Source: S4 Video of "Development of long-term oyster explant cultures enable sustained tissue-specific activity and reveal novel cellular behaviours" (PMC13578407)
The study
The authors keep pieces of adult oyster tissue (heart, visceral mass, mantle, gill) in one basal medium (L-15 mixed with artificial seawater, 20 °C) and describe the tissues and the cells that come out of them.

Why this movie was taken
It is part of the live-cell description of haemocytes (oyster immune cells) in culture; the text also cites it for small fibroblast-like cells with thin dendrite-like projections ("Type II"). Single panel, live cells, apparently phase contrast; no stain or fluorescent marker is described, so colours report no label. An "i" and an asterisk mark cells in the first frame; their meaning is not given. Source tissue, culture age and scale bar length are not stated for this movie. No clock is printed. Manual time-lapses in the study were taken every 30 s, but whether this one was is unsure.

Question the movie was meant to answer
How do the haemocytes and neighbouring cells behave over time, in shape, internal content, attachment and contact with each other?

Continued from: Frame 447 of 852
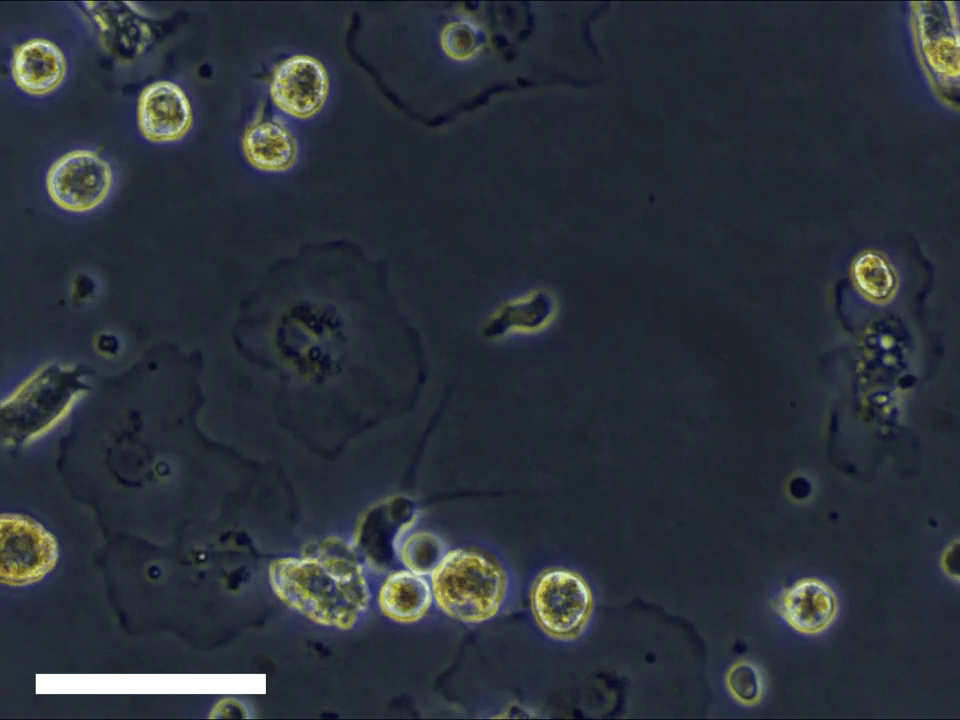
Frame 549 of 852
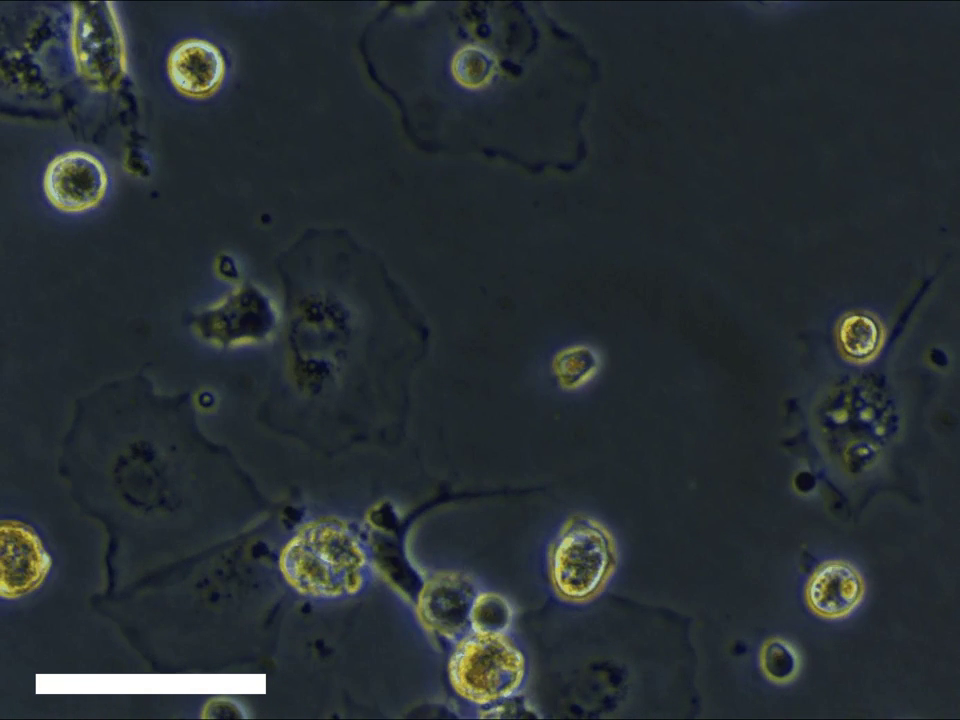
The haemocytes again undo contacts that looked stable. A small cell emerges beside the large lobed cell, which rounds up. It is probably the one lost in that outline, although I cannot trace it continuously, so overlap or tight adhesion now fits better than fusion or engulfment. It crosses the lower-left spread cells, rounds up, then flattens into a dark, angular form beside the next spread cell. That cell's lamella draws back on the contacted side; local contraction triggered by touch is only a guess.

The three-cell group separates, then re-forms lower down as the asterisk cell extends a process to it. Their earlier contact was therefore less lasting than I suggested. The asterisk cell loses most of its upper process and draws a smooth concave edge between its right and lower arms, probably redistributing tension. The small spiky cell from the former five-cell cluster approaches that upper process, then turns back.

The vesicle-filled cell narrows and re-spreads, growing a thin arm. "i" extends a narrow lobe, broadens it and keeps its round body.

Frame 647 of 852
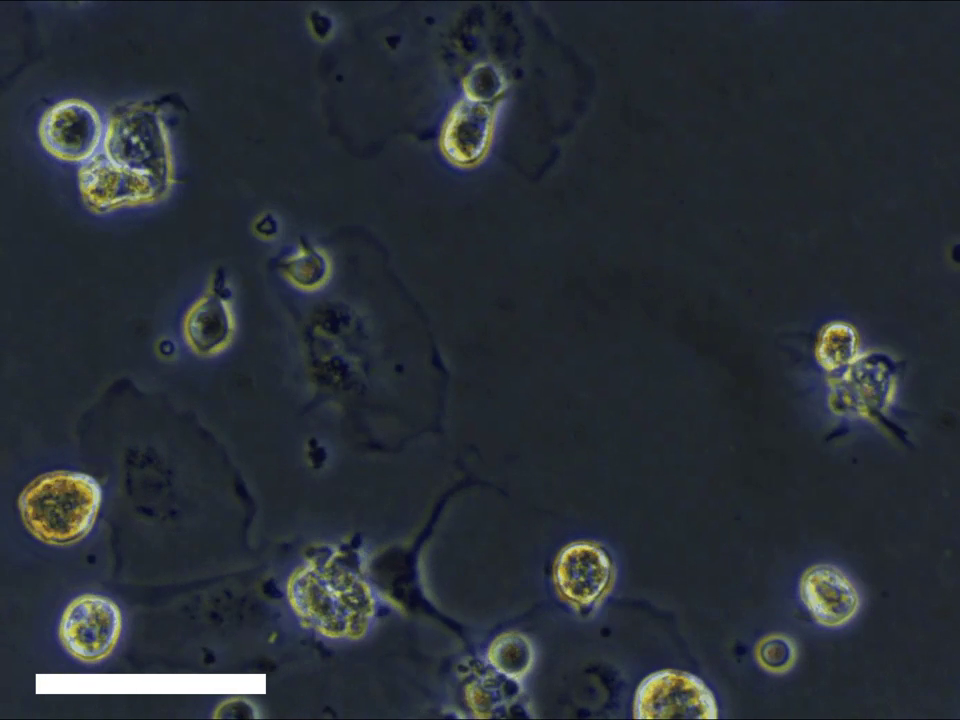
The haemocytes again alternate between crawling and compact states, and the vesicle-filled cell shows how abruptly grip can be lost. A dark, round particle long loose on the substrate comes to lie in its lamella beside the vesicles. The lamella then collapses within about two exposures into a compact body with a few dark, straight strands, probably remnants of adhesions, its round partner still attached. The particle is no longer visible as a free sphere afterwards; it was probably drawn in with the cell, but engulfment is unproven. Rapid contraction with adhesion release fits better than death, given the cell's earlier re-spreading.

The small spiky cell crosses the neighbouring spread cell, passing over its granules and emerging rounded at the far margin with two small projections. The granules remain, again supporting crawling. The angular cell leaves that margin, rounds up and elongates again; the margin had re-extended, so its withdrawal was reversible. A dark clump comes loose from beside the lobed cell and lies free near the spread cell.

A rounded haemocyte flattens, reaches "i" and touches its small round body. Near the upper left, an elongated haemocyte advances behind a ruffled front, and a three-cell cluster forms there.

The asterisk cell's group comes apart, yet its two main arms persist around a smooth concave edge, so its tension does not depend on that group.

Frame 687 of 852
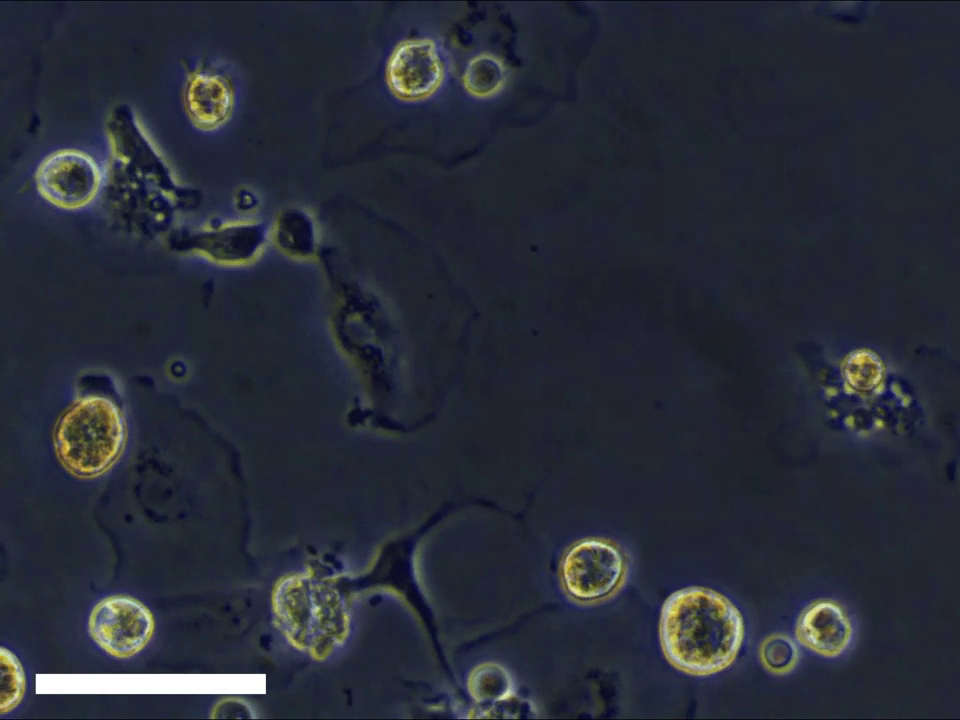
The haemocytes show that losing grip is reversible. The vesicle-filled cell, which had collapsed, re-spreads into a thin sheet with its bright vesicles fanned out and its round partner still attached. This supports contraction with adhesion release over death.

The upper-left cluster breaks up. Its granular member climbs across the angular vesicle-rich cell, leaves on the far side and rounds up with short spikes. The vesicle-rich cell then flattens into a triangular sheet, keeping its other partner. The small spiky cell and its tapered neighbour first round up, then quickly flatten into dark forms, one reaching that sheet. The spread cell beside them draws its near margin into a taut edge, probably by contraction between adhesions; any trigger by contact is a guess. Its lower end narrows to a tip that meets the loose dark clump, which now sits on its margin, as expected of a sticky lamella catching debris.

The large left-hand haemocyte advances behind a broad dark lobe, probably actin-driven. The visitor at "i" separates from the round body, which stays by the granules. The asterisk cell thins into three arms, one still tethering the lobed cell, consistent with tension across that contact.

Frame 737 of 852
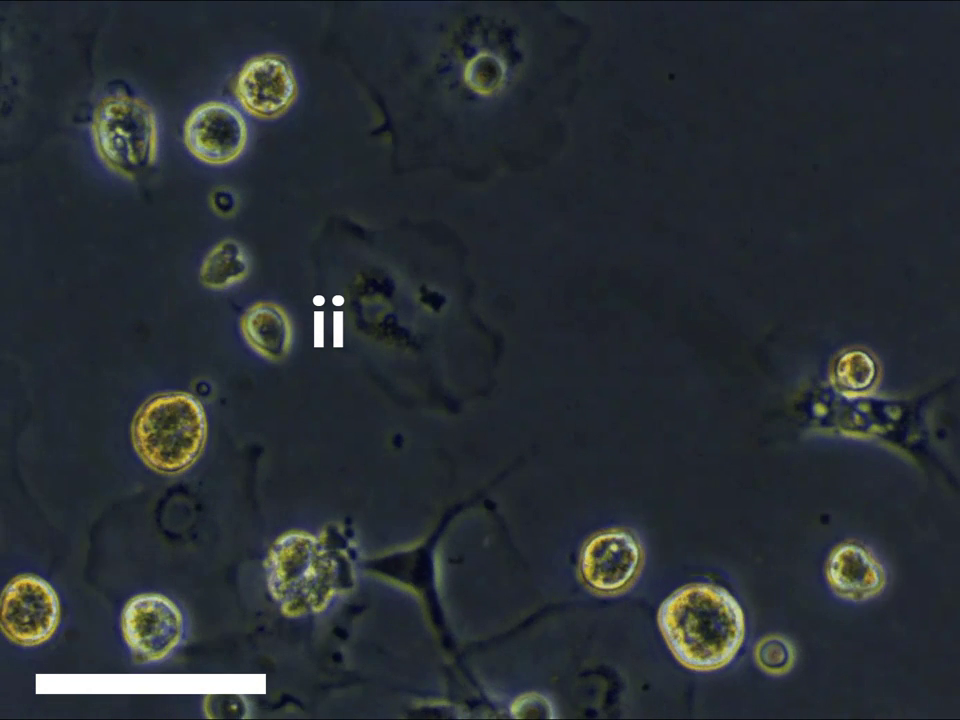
The haemocytes run through a full contact cycle. The tapered cell lets go of the vesicle-rich sheet and rounds up, then re-elongates while its dark neighbour leaves the spread cell now marked "ii". The two flatten into concave-edged forms that touch, press together along a flat, sharp boundary, and part as compact bodies. That intact boundary argues for reversible adhesion, not fusion.

Once its neighbour has moved off, "ii" re-extends its lamella on that side until thin cytoplasm again surrounds the granules. The order fits contact-linked contraction but does not prove it. The dark clump caught at its lower margin travels inward across the lamella to the granules, then passes them towards the far side. Rearward actin flow carrying a surface-bound particle would explain the inward part; the move past the granules shows that it was not fixed among them.

The vesicle-rich cell contracts from a sheet to an oval as its round partner shifts around it and detaches. The large left-hand haemocyte withdraws its dark lobe, rounds up and moves sideways.

"i" loses its visitor but keeps its round body among the granules. The vesicle-filled cell narrows again into a band with taut arms, while the asterisk cell straightens its upper process and keeps tapering to the lobed cell.

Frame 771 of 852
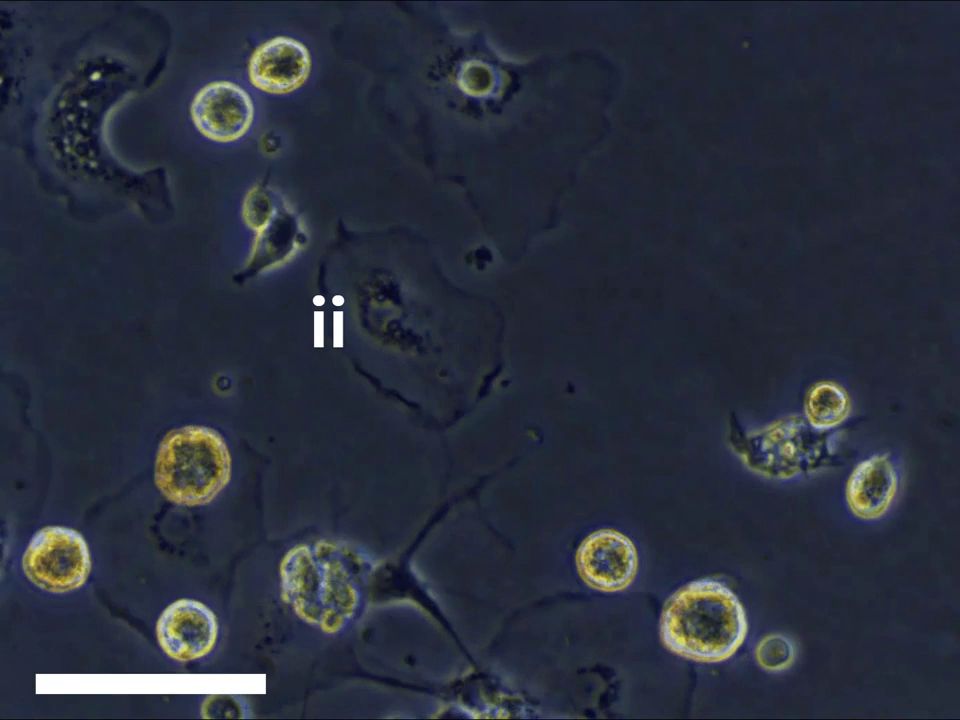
The haemocytes re-spread in some places while losing grip in others. The vesicle-rich upper-left cell elongates, then flattens rapidly into a crescent, its vesicles bordering a smooth concave edge while a lamella spreads opposite, consistent with protrusion balanced by tension between anchors. The vesicle-filled cell goes the other way: its band loses its arms and contracts into a compact, ruffled body with dark strands, keeping its round partner. A rounded haemocyte below becomes teardrop-shaped and crawls up beside it.

The two compact cells near "ii" re-join; the larger flattens into a dark, angular form with its companion attached. The large left-hand haemocyte stays rounded as it moves to the lower-left spread cell's granules, so travel needs no broad lamella.

"ii" releases the dark clump, which moves on to its far margin and is left outside as the cell edge withdraws. The clump came and went intact, so it was probably held on the surface and never taken up. "i" extends a lobe close to it, keeping its round body. The asterisk cell's body shortens against the lobed cell, probably pulled in by contraction along their tether.

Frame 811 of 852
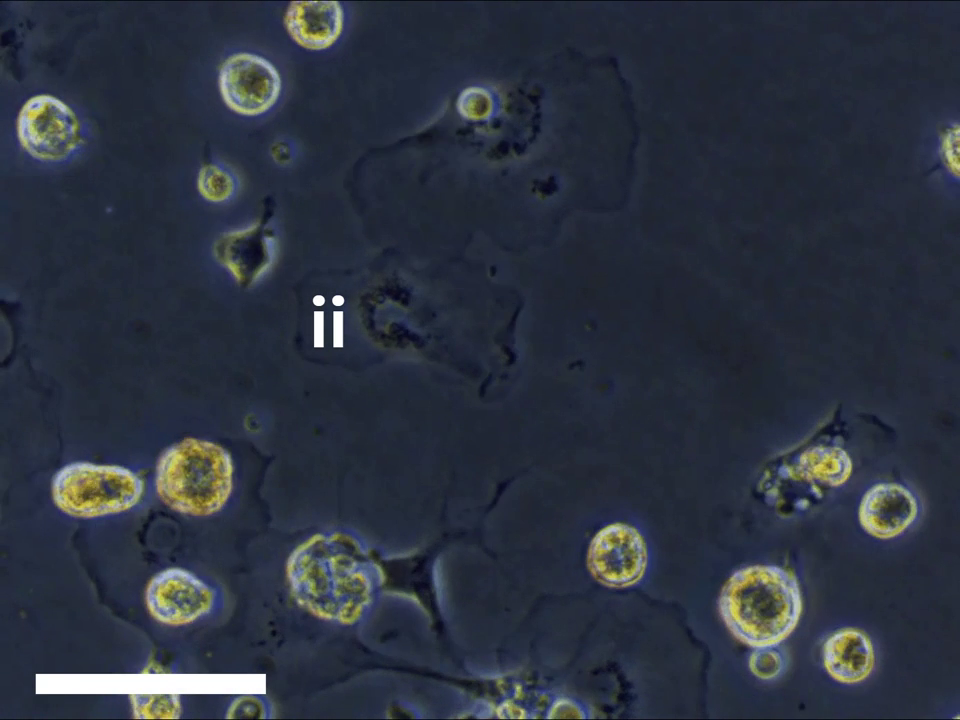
The spread haemocyte "i" appears to pick up the dark clump shed from "ii". As its lobe draws back, the clump moves with it across the thin lamella towards the granules. Rearward actin flow carrying a surface-bound particle would explain this inward path, and it could precede uptake, though engulfment is not shown. The granules meanwhile shift to one side of the round body, so that body looks less embedded among them than I implied.

The vesicle-rich crescent holds its shape for about half the interval, then rapidly shortens into a rod and rounds up phase-bright, probably as adhesions release under contraction. The vesicle-filled cell instead stretches diagonally between dark strands, and its round partner climbs from its edge onto its vesicles.

"ii" pulls in its margin, then re-extends on the opposite side. Its nearby dark neighbour narrows, loses its small companion and re-flattens alone. The far-left haemocyte elongates and crawls up to the large one. The asterisk cell thickens around a smooth concave edge while its lower arm shortens, still joined to the lobed cell.

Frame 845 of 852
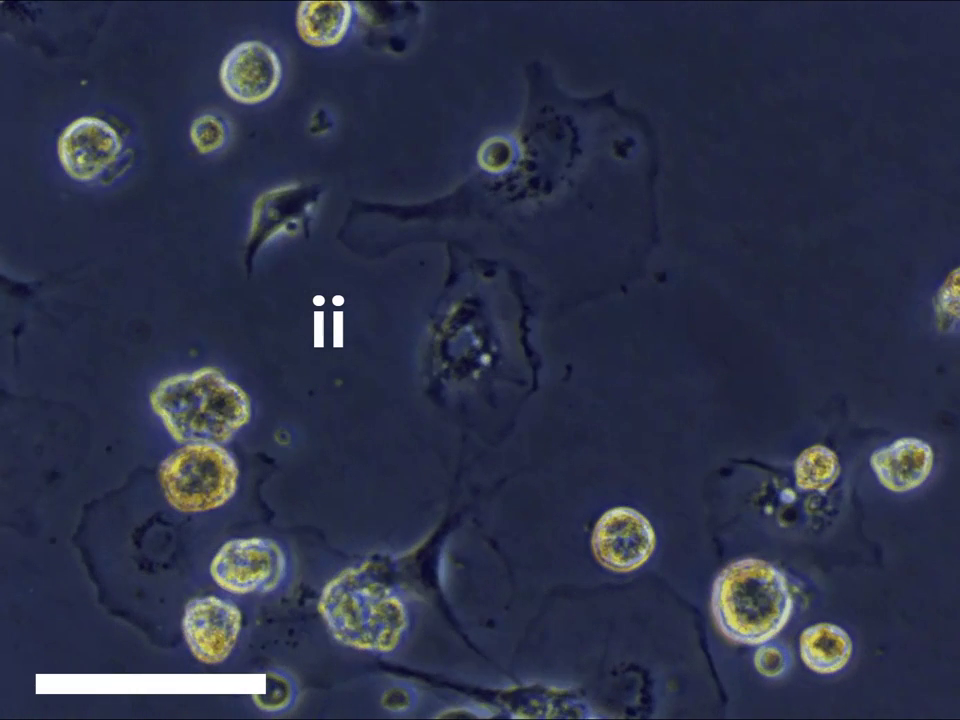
Spread haemocyte "ii" now shows the abrupt loss of grip seen earlier in the vesicle-filled cell. Its far margin lets go, and within about two exposures its granules gather into a thick, bright body near the dark edge on the opposite side. It then flattens again around them, so contraction with adhesion release fits better than death. Its new lamella reaches the margin of "i", and small bright vesicles, not visible among the granules before the contraction, remain there after it. Fluid uptake, vesicle fusion or a change in thickness could explain them.

"i" draws one side into a lobed arm with a taut edge, keeping its round body. The dark clump has not joined the granules: it stays at their outer side, so its inward transport has stalled and uptake remains unproven.

The vesicle-filled cell re-spreads into a broad, thin sheet as its round partner returns to its edge. The far-left haemocyte swings around the large rounded one and pushes out ruffled lobes, probably actin-driven, while still attached. Below them, two haemocytes meet and then part slightly over the lower-left spread cell, whose ring of granules persists. The asterisk cell lengthens its lower arm and thins its body, still touching the lobed cell.

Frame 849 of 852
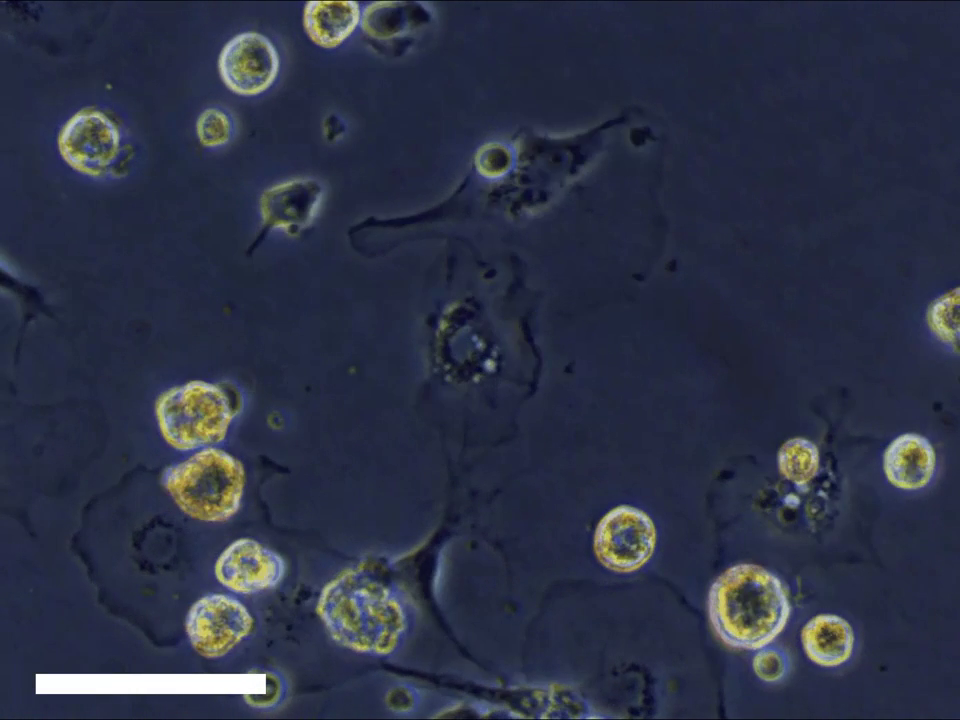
Spread haemocyte "i" tightens along its upper side. The lamella there withdraws, leaving a taut edge from the round body to a pointed tip at the dark clump, while the granules gather into a thicker, elongated body and the leftward arm narrows. Contraction between remaining anchors would explain this, and a faint lamella persists on the lower right. The clump sits at the new tip rather than nearer the granules, so it may be stuck at the margin, which further weakens the case for uptake. The change happens between two successive exposures, so it was fast on the scale of this recording and its course was not resolved.

The dark neighbour of "ii" also contracts, becoming a thicker body with one narrow tail. The far-left haemocyte draws in its ruffled lobes and rounds up beside the large one, which grows a small point. "ii" keeps its thin lamella around a clearer granule ring. The vesicle-filled cell's round partner shifts along its vesicles. The asterisk cell stays anchored to the lobed cell, almost unchanged, so contraction here is local to individual cells.

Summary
Oyster haemocytes behave here as loosely social, shape-changing cells. Actin protrusion probably drives their spreading and crawling, while contraction and adhesion release would pull them back into compact forms. At frame 1, thin spread cells with central granules lie among rounded and angular ones, but these are not fixed classes. From frame 109 onward, haemocytes meet, climb over spread neighbours and leave. A cluster of at least five forms by frame 311 and has dissolved by 353. Spread cells generally keep their granules when crossed, though their margins change. The vesicle-filled cell spreads from a compact form by 353, narrows by 413, collapses by 647, re-spreads by 687, contracts again by 771 and is broad by 845. "ii" loses its grip and re-flattens by 845. A loose dark clump is caught by "ii", carried across it, released, and then caught by "i" (673–811). The asterisk cell, probably Type II, remodels its processes around taut concave edges and stays beside a large lobed cell from about 311 to the end. Each exposure is held for about four frames throughout, giving roughly 200 exposures; at the study's 30 s interval that would be about 100 minutes, but the interval is unconfirmed, so no speeds are given.

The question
The movie answers it partly. Shape, attachment and contact are clear: spreading and rounding are reversible (413, 647–687, 771–845), and haemocyte contacts are mostly brief, with boundaries usually visible (275, 311–353, 737). Some contacts last, including the round body on "i" (1–849), the round partner of the vesicle-filled cell (from 335) and the asterisk and lobed cells. Internal content is less clear. Granules gather and fan out with cell shape. Bright vesicles fade from "i" early, one inclusion vanishes from a spread cell within one exposure (by 215), and bright vesicles appear in "ii" only after it contracts (827–849), but their identity is unknown. Engulfment, fusion and completed division are not shown. Cell lineage, actin, contraction and viability cannot be established without markers.

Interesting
1. Broadly spread cells collapse, then re-spread (vesicle-filled cell, 647–687; "ii", 845), and the collapses take only about two exposures. This could be a reversible switch in adhesion and contractility rather than death. The reversal is well supported, the mechanism is not. Live actin and viability dyes, with myosin or Rho-kinase inhibitors, would test it.

2. Spread cells catch debris without clearly swallowing it. The dark clump starts beside the lobed cell (621), rides inward over "ii" to its granules (717), leaves at the far margin (771), and is then carried inward over "i" before stalling (777–845). A dark, round particle drawn to the vesicle-filled cell (557–635) is not seen free after that cell collapses, and "i" keeps a small round body throughout. Surface transport by rearward actin flow may come before a choice between uptake and release. I am confident of the clump's path and unsure whether anything is internalised. Confocal stacks with a membrane dye, and pH-sensitive beads, would separate binding from uptake.

3. The asterisk cell's contact with the lobed cell outlasts most haemocyte contacts, though at times it is only a narrow link, and its body shortens towards that cell at 771. The link may carry tension. Confidence is moderate for persistence and low for force. Laser-cutting the process and measuring recoil, or traction microscopy, would test it; lineage markers would identify both partners.

